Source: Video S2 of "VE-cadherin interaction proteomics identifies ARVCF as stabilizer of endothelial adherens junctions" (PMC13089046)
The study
The authors use mass spectrometry to find binding partners of VE-cadherin, the adhesion protein of endothelial adherens junctions, in cultured human umbilical vein endothelial cells (HUVECs). They then study one partner, the catenin-family protein ARVCF, by tagging it and by silencing it with lentiviral shRNAs.

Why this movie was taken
To compare live cell-cell junctions with and without ARVCF silencing. Left panel: shControl. Right panel: shARVCF (which of the two shRNAs is not stated). Both express VE-cadherin-GFP from a lentivirus, so the signal reports VE-cadherin. Live widefield imaging, shown in inverted grey: darker means more VE-cadherin-GFP. Each panel shows a cropped strip with a roughly horizontal junction. 30 s per frame; the printed clock runs from 00:00 to 01:09, which fits hours:minutes (139 frames, about 69 min). No scale bar is visible in the frames supplied.

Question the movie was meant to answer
How does VE-cadherin at the junction behave over about an hour in control and ARVCF-silenced cells, and do the two differ?

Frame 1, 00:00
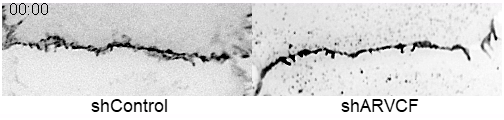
Two neighbouring endothelial cells in each panel hold together through VE-cadherin, whose extracellular domains bind across the cell border. Inside, β-catenin and α-catenin couple its tail to actin, while p120-family catenins bind nearer the membrane. p120 itself is known to shield VE-cadherin from endocytosis; ARVCF belongs to the same family, so its loss might alter VE-cadherin retention, turnover or junction movement. Junctions normally remodel continually, as actin-driven protrusions make new contact, actomyosin pulls on it and VE-cadherin is recycled.

At the start, both cell pairs are joined along most of the border. The control junction is a ragged band with fine side strands and small mesh-like patches, probably where the two membranes overlap. The ARVCF-silenced junction is a more compact, thick line with short oblique spurs and thin or interrupted stretches; spurs like these often mark places where actin bundles pull on the junction, though actin is not labelled here. VE-cadherin also sits in many puncta across the silenced cells, few of which appear in control. These could be endocytic vesicles, newly made cargo or surface clusters, and differences in expression, focus or contrast could contribute. One frame of one junction per condition cannot show turnover or establish an ARVCF effect.

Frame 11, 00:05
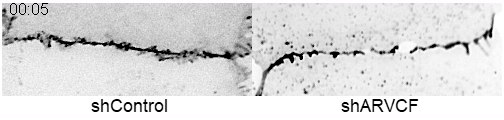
The ARVCF-silenced pair is losing adhesion in mid-junction, while the control pair remodels its border without visibly separating. In the silenced cells, the VE-cadherin line thins and splits into short segments with spurs, and from about 00:04 to 00:05 a rounded gap opens. The gap is paler than the cell bodies around it, so the membranes have probably parted there rather than merely lost VE-cadherin where they still overlap. Actomyosin pull on weakened adhesion could do this, though neither force nor actin is shown. New contact is also attempted: near the right-hand neighbouring border, a faint VE-cadherin strand crosses an earlier break soon after 00:03, but it has weakened again by 00:05, so this link is not yet secure.

In control, faint VE-cadherin patches spread first into one cell's side and then the other's, fading within minutes as the junction straightens. This resembles the small junctional lamellipodia known in endothelium, which overlap the neighbour and renew VE-cadherin contacts (PMC7815704). One gap in one junction cannot yet be attributed to ARVCF loss.

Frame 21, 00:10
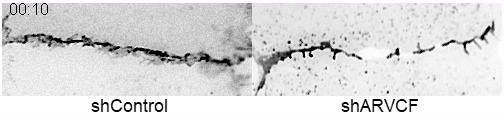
The ARVCF-silenced pair is both losing and regaining contact. The gap seen at 00:05 largely closes between 00:06 and 00:07, but little VE-cadherin line returns there. The adjacent small break then widens over about four minutes into the elongated opening now present. Cells may reclose a gap by protrusion before clustering VE-cadherin, leaving a weak stretch, while tension spreads the neighbouring break; tension is not measured here. Toward the right-hand border, the weak link becomes a firm VE-cadherin line by about 00:08.

Near the left-hand corner of the same junction, VE-cadherin spreads from about 00:08 from a line into a broad plaque, and the pale space beyond it shrinks by about half by 00:10. This probably marks membrane overlap that is closing the space, so the silenced cells can still build such contacts.

In control, a faint VE-cadherin patch extends into the upper cell around 00:08–00:09 as the line beside it opens into a small mesh. It fades by 00:10, when another patch appears on the opposite side. No separation accompanies this turnover, consistent with overlapping protrusions renewing contact.

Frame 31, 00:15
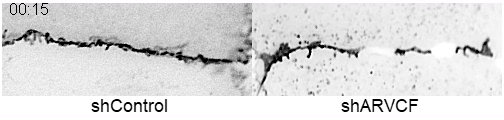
The ARVCF-silenced pair loses adhesion at a second site while the first opening persists. Around 00:11 the VE-cadherin line parts to the right of that opening, and within about three minutes the split widens into a rounded gap as pale as the first, so the membranes have probably separated here too. A short VE-cadherin segment still holds the cells together between the gaps. At the new gap's right edge VE-cadherin thickens into a dark knob, then a hook, as the junction beyond it shortens toward the corner. Recoil under actomyosin tension, gathering surviving adhesions at the edge, would fit, but tension is not measured.

Adhesion is also rebuilt nearby: a break beside that corner is bridged by about 00:13, and VE-cadherin spreads into a triangular plaque, probably overlapping membrane. Loss of contact is therefore local.

In control, the left-hand mesh bows into a small arch and side patches shrink as much of the line becomes smoother, with no gap. Repeated opening strengthens the contrast between these two junctions, but each condition is still one example.

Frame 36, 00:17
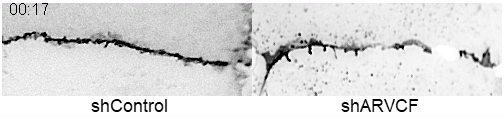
The ARVCF-silenced cells reseal their first opening while the second stays open. The elongated gap narrows to a slit and is nearly gone by 00:16. About half a minute later a faint, arched VE-cadherin band spans it, still patchy at 00:17. Membrane contact therefore seems to come first and VE-cadherin accumulation second, as suspected for the closure at 00:06, but this time more VE-cadherin follows.

Similar diffuse bands spread along the upper cell's side of the junction, left of the repair and over the segment between the two gaps. They probably mark a broad front of overlapping membrane, perhaps driven by lamellipodia; with both cells labelled, the protruding one is uncertain. At the second gap no such band spans the opening, and the VE-cadherin chain at its right edge draws slightly closer to the corner plaque, consistent with continued pull.

In control, the small arch flattens and a side patch briefly grows mid-junction, without a visible gap opening along the main border.

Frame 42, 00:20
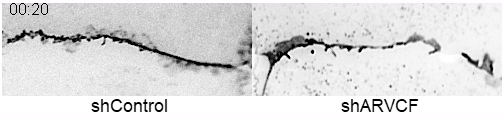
The ARVCF-silenced cells consolidate the contact they regained at the first opening, while the second gap shrinks but stays open. Over the repaired stretch, the diffuse VE-cadherin band sharpens within about a minute into a thin, nearly continuous line, consistent with overlapping membrane maturing into clustered adhesions. From about 00:18 the line's free end curls around the second gap's left edge and advances slightly into it, as the gap loses about half its area. Near the left corner, the VE-cadherin plaque spreads broadly along the upper cell's side, the largest probable overlap so far.

One VE-cadherin spur beneath the crest, pointing into the lower cell, shortens and pinches off at about 00:19; by 00:20 it is a dense round body clear of the line. Endothelial cells are known to pull VE-cadherin off a junction into the neighbour by actomyosin force (trans-endocytosis, PMC3946293). That would fit, but a single label cannot show which cell's protein it carries or whether a membrane encloses it.

In control, the stepped right half smooths into a thin line as faint patches come and go along both cells' sides, while the left half becomes more meshed. Without any gap, this again fits overlap-based remodelling. Only the silenced pair has visibly opened so far.

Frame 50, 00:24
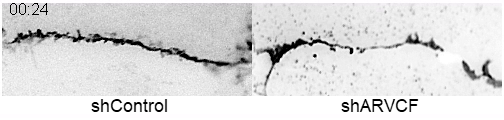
The ARVCF-silenced cells are condensing their overlaps into compact adhesions while the line between them weakens. The broad VE-cadherin plaque near the left corner contracts and darkens against the junction. From about 00:23 the patch behind the second gap also shrinks, leaving two short peaks. Retracting overlaps, with VE-cadherin clustering or actin bundles pulling on what remains, would fit. Between them the line loses many of its spurs and becomes thin, faint and partly beaded by 00:24. General bleaching is unlikely, since the left plaque darkens meanwhile. Thinning came before the opening at 00:05, but no new gap is visible here. The second gap stays open; across it, the rod spreads into a small plaque and the corner plaque narrows to a hook, so that edge is remodelling without resealing.

In control, the patches beneath the right half fade by about 00:23, then the smooth line roughens and opens into a tiny mesh as another patch forms nearer the corner. Straight control stretches are therefore temporary states, again without visible separation.

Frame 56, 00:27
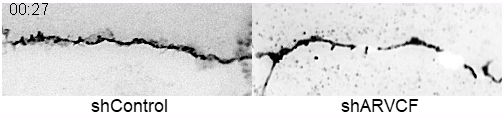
The ARVCF-silenced cells now separate where their VE-cadherin line had thinned. By about 00:25 small pale openings appear in that stretch, on either side of a short VE-cadherin bar that persists to 00:27, lying across the border as a likely residual tether between the cells. This matches the thinning before the 00:05 opening: sparse adhesions may fail under ordinary actomyosin pull. As the break forms, the remaining line to its right shortens and then thickens, and the two peaks beyond merge into a compact mound, consistent with recoil and clustering of VE-cadherin. The second gap enlarges somewhat, and the plaque at its right edge thins to a short rod, reversing its partial resealing.

In control, the line briefly breaks in its right half around 00:26 but reconnects by 00:27, with no comparably pale opening. Faint patches spread nearby on both cells' sides, so overlapping membranes probably preserve contact while VE-cadherin reorganises.

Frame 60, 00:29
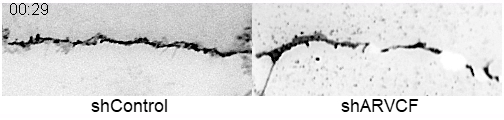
The ARVCF-silenced cells reseal half of their newest break by rebuilding overlap beside it. From about 00:28 a diffuse VE-cadherin band spreads along the upper cell's side of the left segment, first at its crest and then toward the break. Over the same minute the segment's free end reaches the short VE-cadherin bar and joins it by 00:29. The bar therefore probably served as a surviving foothold for re-adhesion, with protrusion carrying fresh membrane contact alongside it. Beyond the bar a small pale opening persists, and the second gap stays open with no band spanning it. Past its right edge the corner hook straightens and the pale space between it and the rod becomes clearer, so contact there is still weak.

In control, the faint patch under the right half shrinks and fades by 00:29 as the tiny mesh above it condenses into the line. Fine strands and another patch appear on the lower cell's side farther left: overlap is renewed elsewhere, still without a gap.

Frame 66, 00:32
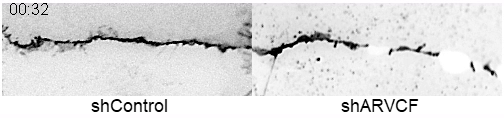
The ARVCF-silenced cells fail to hold their latest repair, and the opening beyond it lengthens. From about 00:31 VE-cadherin fades where the left segment had rejoined the short bar, leaving a faint end by 00:32. The foothold inferred at 00:29 was therefore short-lived. Across the opening, the middle segment draws back and gains a short crosswise bar at its free end and more spurs, consistent with actin bundles pulling on fewer adhesions. The second gap widens by nearly half, now flanked by shortened remnants. Beyond it, the pale space between rod and hook narrows to a thin strip but does not close. Near the left corner, VE-cadherin is redistributed: a faint patch spreads and darkens along the upper side from about 00:30, probably new overlap, while the border running down from that corner loses much of its VE-cadherin. No clear pale opening appears along that fading border, so its membranes may still touch.

In control, the lower cell's patches grow and thin on the left, then a new one appears on the upper cell's side around 00:31. The right half smooths, with a tiny mesh opening and a faint stretch near the corner, but no gap.

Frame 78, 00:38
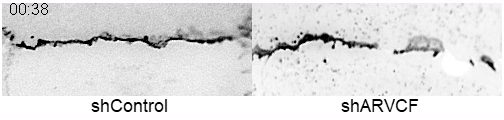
The ARVCF-silenced cells switch from losing contact to rebuilding it around the segment between their two gaps. The second gap keeps widening to its largest size around 00:36. At about 00:37 diffuse VE-cadherin appears at that segment's right end and within a minute becomes a dome on the upper cell's side with a darker arched rim. A membrane overlap, probably driven by a lamellipodium, would fit this speed and shape. The gap begins to shrink as the dome appears, from its upper left beside it, losing about a third of its area by 00:38, so the protrusion may be closing it. Meanwhile the first opening loses most of its paleness between 00:37 and 00:38 with no VE-cadherin line across it, again suggesting that contact precedes clustering. The rod across the second gap dwindles to a spot.

To the left, a VE-cadherin strand peels off the crest's upper edge at about 00:36 and breaks into a row of dark puncta, probably clusters left by retracting membrane, though internalisation is possible. The border running down from the left corner is now almost without VE-cadherin.

In control, lower-side patches fade on the left while a broad band persists on the upper cell's side of the right half, above a line that bows downward. VE-cadherin stays faint near the right corner, yet no gap opens.

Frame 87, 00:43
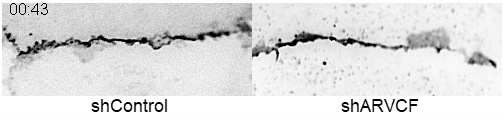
The ARVCF-silenced cells now reseal both openings, so the second gap, open for about half an hour, was reversible. At the first, VE-cadherin segments extend toward each other from about 00:39 and join by about 00:42, following the earlier loss of paleness. The second narrows to a slit by about 00:41 and closes within the next minute, leaving a faint VE-cadherin strand that becomes an arch by 00:43. The dome broadens on one side while the corner hook spreads into a triangular plaque on the other, so overlapping membrane probably advanced from both edges. The dome then loses its dark rim and becomes a more even sheet, not yet condensed into a line. At the left corner, the nearly faded border that ran down between the lower cell and its other neighbour keeps VE-cadherin only in a short stub, which darkens from about 00:40 while the rest stays barely visible. That VE-cadherin may be gathering at the corner, or may still be pulled there.

In control, diffuse patches spread beneath the left half from 00:39–00:40 as its step loosens into a slanted mesh by 00:43, again without a gap. Silencing has therefore not abolished repair here; the pairs differ mainly in how often contact is lost.

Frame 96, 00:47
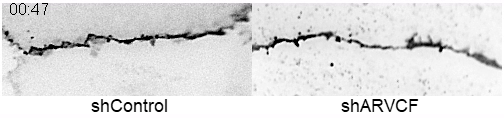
The ARVCF-silenced cells now consolidate their resealed border, with no obvious gap left by 00:47. Over the former second gap, the faint VE-cadherin arch becomes a thin line by about 00:45 to 00:46, and the corner plaque lengthens into a band continuous with it. The dome darkens from about 00:44 but persists as a sheet until about 00:46, then collapses within about a minute, its right side first, into a dense VE-cadherin line with upright spurs. The overlap has probably retracted, as junctional lamellipodia are known to do when their VE-cadherin plaques cluster into the junction (PMC7815704), leaving adhesions drawn out where actin bundles pull; some VE-cadherin could also have been internalised. Near the left corner, the last stub of the faded descending border shortens to a beaded knob, so VE-cadherin is concentrating on the upper-lower cell border. The middle stretch stays thin, and such stretches have opened before.

In control, the right-hand mesh condenses into a smooth line, while the left-hand step sharpens again and the patches beneath it shrink. Both pairs are therefore turning overlap into linear junction, the silenced pair after losing contact, the control without visible separation.

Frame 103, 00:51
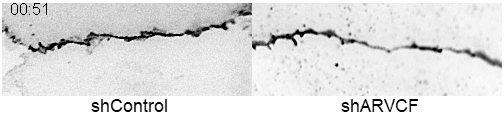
The ARVCF-silenced cells keep their repaired border closed, and the thin middle stretch that seemed likely to reopen has so far held. From about 00:48 the upright VE-cadherin spurs left by the dome shorten and disappear one after another, until by 00:51 the segment is a nearly flat line. Lost pull from the upper cell's actin bundles, or removal of VE-cadherin from the spurs, could explain this. To its left, the beaded middle stretch becomes a more continuous thin line by about 00:50, then kinks sharply toward the lower cell by 00:51. That suggests unequal force at one point, but the border yields without parting. Oblique spurs persist on the left segment, so the flattening is local.

In control, the smooth right half loosens again from about 00:48, with small meshes and a short fork of VE-cadherin near the corner, where the line stays faint. The lower patch at the step thins. No new gap appears, so over these minutes both pairs remodel while staying joined.

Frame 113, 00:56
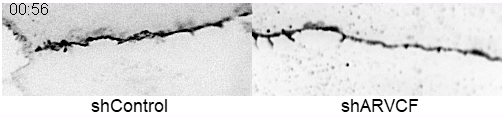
The ARVCF-silenced cells strengthen the repaired border, so the thin middle stretch has now held for more than ten minutes. Its kink relaxes by about 00:54, and by 00:56 a straighter, more continuous, finely beaded VE-cadherin line runs through it, suggesting that the pull there evened out and new adhesions clustered. Toward the right corner, the broad VE-cadherin band narrows into a line. Remodelling shifts left: from about 00:53 a diffuse patch spreads from the crest onto the upper cell's side, probably new membrane overlap, while spurs into the lower cell lengthen beside it, consistent with actin bundles pulling on adhesions. Protrusion and pull thus act side by side without separation.

In control, the left-hand step slackens into a gentle slope, and from about 00:55 a faint patch spreads over it on the upper cell's side, whereas earlier patches there lay below. VE-cadherin thins where this junction meets its left neighbour, but no clear gap opens. Both borders remain joined, so the silenced pair's instability was episodic.

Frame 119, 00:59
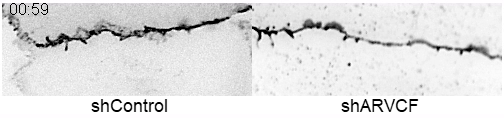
The control cells now build a VE-cadherin network from overlap, without losing contact. The diffuse patch over the left half, on the upper cell's side, breaks into strands from about 00:57, and by 00:59 these form small open meshes joined to the line. VE-cadherin is probably clustering within overlapping membrane. At the former step, the line's lower corner is left as a short spur as the line beside it straightens, while a neighbouring spur lengthens into the lower cell; actin bundles pulling on anchored adhesions would fit. A separate lower-side patch appears mid-junction around 00:58, so overlap forms on both sides.

The ARVCF-silenced cells also stay joined while renewing overlap. The crest's patch darkens and divides into two lobes, the right-hand plaque broadens onto the upper cell's side from about 00:57, and a small arched band appears between them at 00:59. The middle line left of that band is thin again but unbroken. In this interval the two borders behave alike, which again argues against a constant defect in the silenced pair.

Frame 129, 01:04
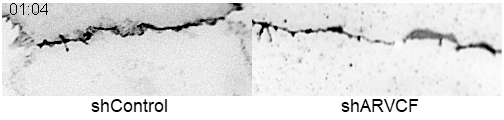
The ARVCF-silenced cells rebuild a broad overlap, yet lose adhesion at its edge, ending roughly 20 minutes without an obvious gap. From 01:00 the small arched band swells into a pale dome on the upper cell's side as the VE-cadherin line beneath it disperses. A lamellipodium-like protrusion spreading adhesions over a larger contact would fit. A smaller dome bridges a break in the line to its right by about 01:01. Both then flatten and darken, probably as the overlap retracts and VE-cadherin concentrates, while a spur beneath points into the lower cell. To their left, the thin line becomes beaded, fades at its end by about 01:03 and parts into a small pale opening by 01:04, so sparse adhesion again precedes separation. The crest's lobes meanwhile condense into the line.

In control, the left-hand network shrinks into a sharp step beside a compact mesh, and small meshes near the right corner open and resolve. VE-cadherin is sparse at both corners, but the main border stays joined.

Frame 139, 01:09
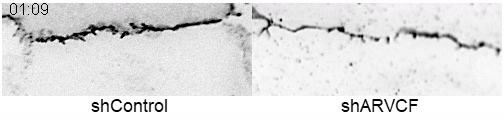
The ARVCF-silenced cells end the movie partly re-contacting at their last opening, with adhesion there still discontinuous. The opening stays pale until about 01:06. From 01:07 small VE-cadherin clusters appear at its left edge, and by 01:09 short crosswise bars stand there as the paleness fades, so membrane contact is probably returning before a continuous line. To its right, the dome flattens by about 01:06 into a dense line, again consistent with overlap retracting and concentrating VE-cadherin. The corner band thins and grows spurs, while part of the left segment becomes smoother.

In control, the knobbed spur shortens into the border as the step relaxes into a slope, perhaps because local pull is released. The mid-junction mesh opens into oblique forks and a faint patch spreads on the upper cell's side, without a gap.

Over the hour, both pairs remodelled and rebuilt contacts, but only the silenced pair repeatedly opened. That would fit less stable adhesion without ARVCF, though one junction per condition cannot establish it.

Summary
Endothelial cells hold together through VE-cadherin, which binds across the border and couples through catenins to actin. Protrusion makes new contact, actomyosin pulls on it, and VE-cadherin clustering and recycling remodel it. The control pair kept its main border joined throughout, as VE-cadherin alternated between smooth line, small meshes and faint side patches, probably overlapping membranes. The ARVCF-silenced pair opened in mid-junction by 00:05, with further openings at about 00:06–00:10, 00:11–00:14 and 00:25; at least one clear opening was present from about 00:09 to 00:41. Repair was repeated: the first opening nearly closed by 00:16 and gained a VE-cadherin band, and the gap to its right, open for about half an hour, began to shrink as a broad VE-cadherin dome appeared at 00:37 and closed by about 00:42. In several repairs paleness faded before a VE-cadherin line formed, so membrane contact probably came first. The dome condensed into a line by 00:47. Meanwhile the border running down from the left corner lost nearly all its VE-cadherin from about 00:28 to 00:38. The main border held for roughly 20 minutes, reopened around 01:03–01:04, and was only partly rejoined at 01:09.

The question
The movie answers this partly. In control, VE-cadherin was continually rearranged along a border that never became paler than the cells beside it (00:17, 00:32, 00:51, 01:09). In ARVCF-silenced cells, the line repeatedly thinned, broke into segments and opened (00:17, 00:32), yet could be restored (00:51) before breaking again (01:09). These two junctions therefore differ mainly in how often contact is lost, while both can form probable overlaps and linear junctions. This fits ARVCF supporting stable adhesion, and in mouse lens ARVCF loss is known to reduce N-cadherin at cell borders (PMC9297370). One junction per condition and one unspecified shRNA cannot establish it. Differences in VE-cadherin-GFP expression, cell density or tension could contribute. VE-cadherin turnover was not measured.

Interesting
1. Thin or beaded VE-cadherin stretches preceded openings in silenced cells (00:05, 00:25, 01:04), yet one held from 00:43 past 00:56. Sparse adhesion may permit rupture, with local tension deciding; moderately sure of the sequence, unsure of the cause. Puncta and fine edges dim in the silenced panel over the last quarter-hour, so bleaching or focus may add to the late thinning. Test with VE-cadherin, membrane and actin imaging, laser ablation and myosin inhibition.

2. Probable overlaps became lines with spurs (dome, 00:37–00:47), and the gap beside the dome began to shrink as it appeared. In other HUVEC work, junctional lamellipodia form where VE-cadherin is sparse, then retract as it clusters and closes gaps (PMC7815704); that repair seems to work here even with ARVCF silenced. Moderately sure. Label the two cells' membranes differently, image actin, and inhibit Arp2/3 or Rac1 during gap closure.

3. VE-cadherin leaves the junction line in discrete bodies. A spur pinched off into the lower cell at 00:19 and remained as a round body to 01:09, which resembles known trans-endocytosis (PMC3946293), and detectable puncta were more than twice as many in the silenced panel as in control at 00:00. They could reflect increased endocytosis, as might follow if ARVCF shields VE-cadherin as p120 does, or newly made cargo, surface clusters, expression or contrast differences. The study itself reports that surface VE-cadherin is maintained after silencing, which argues against gross loss. Low confidence. Test with differently tagged VE-cadherin in the two cells, surface antibody uptake, endosome markers, and rescue with shRNA-resistant ARVCF, including a mutant unable to bind VE-cadherin.

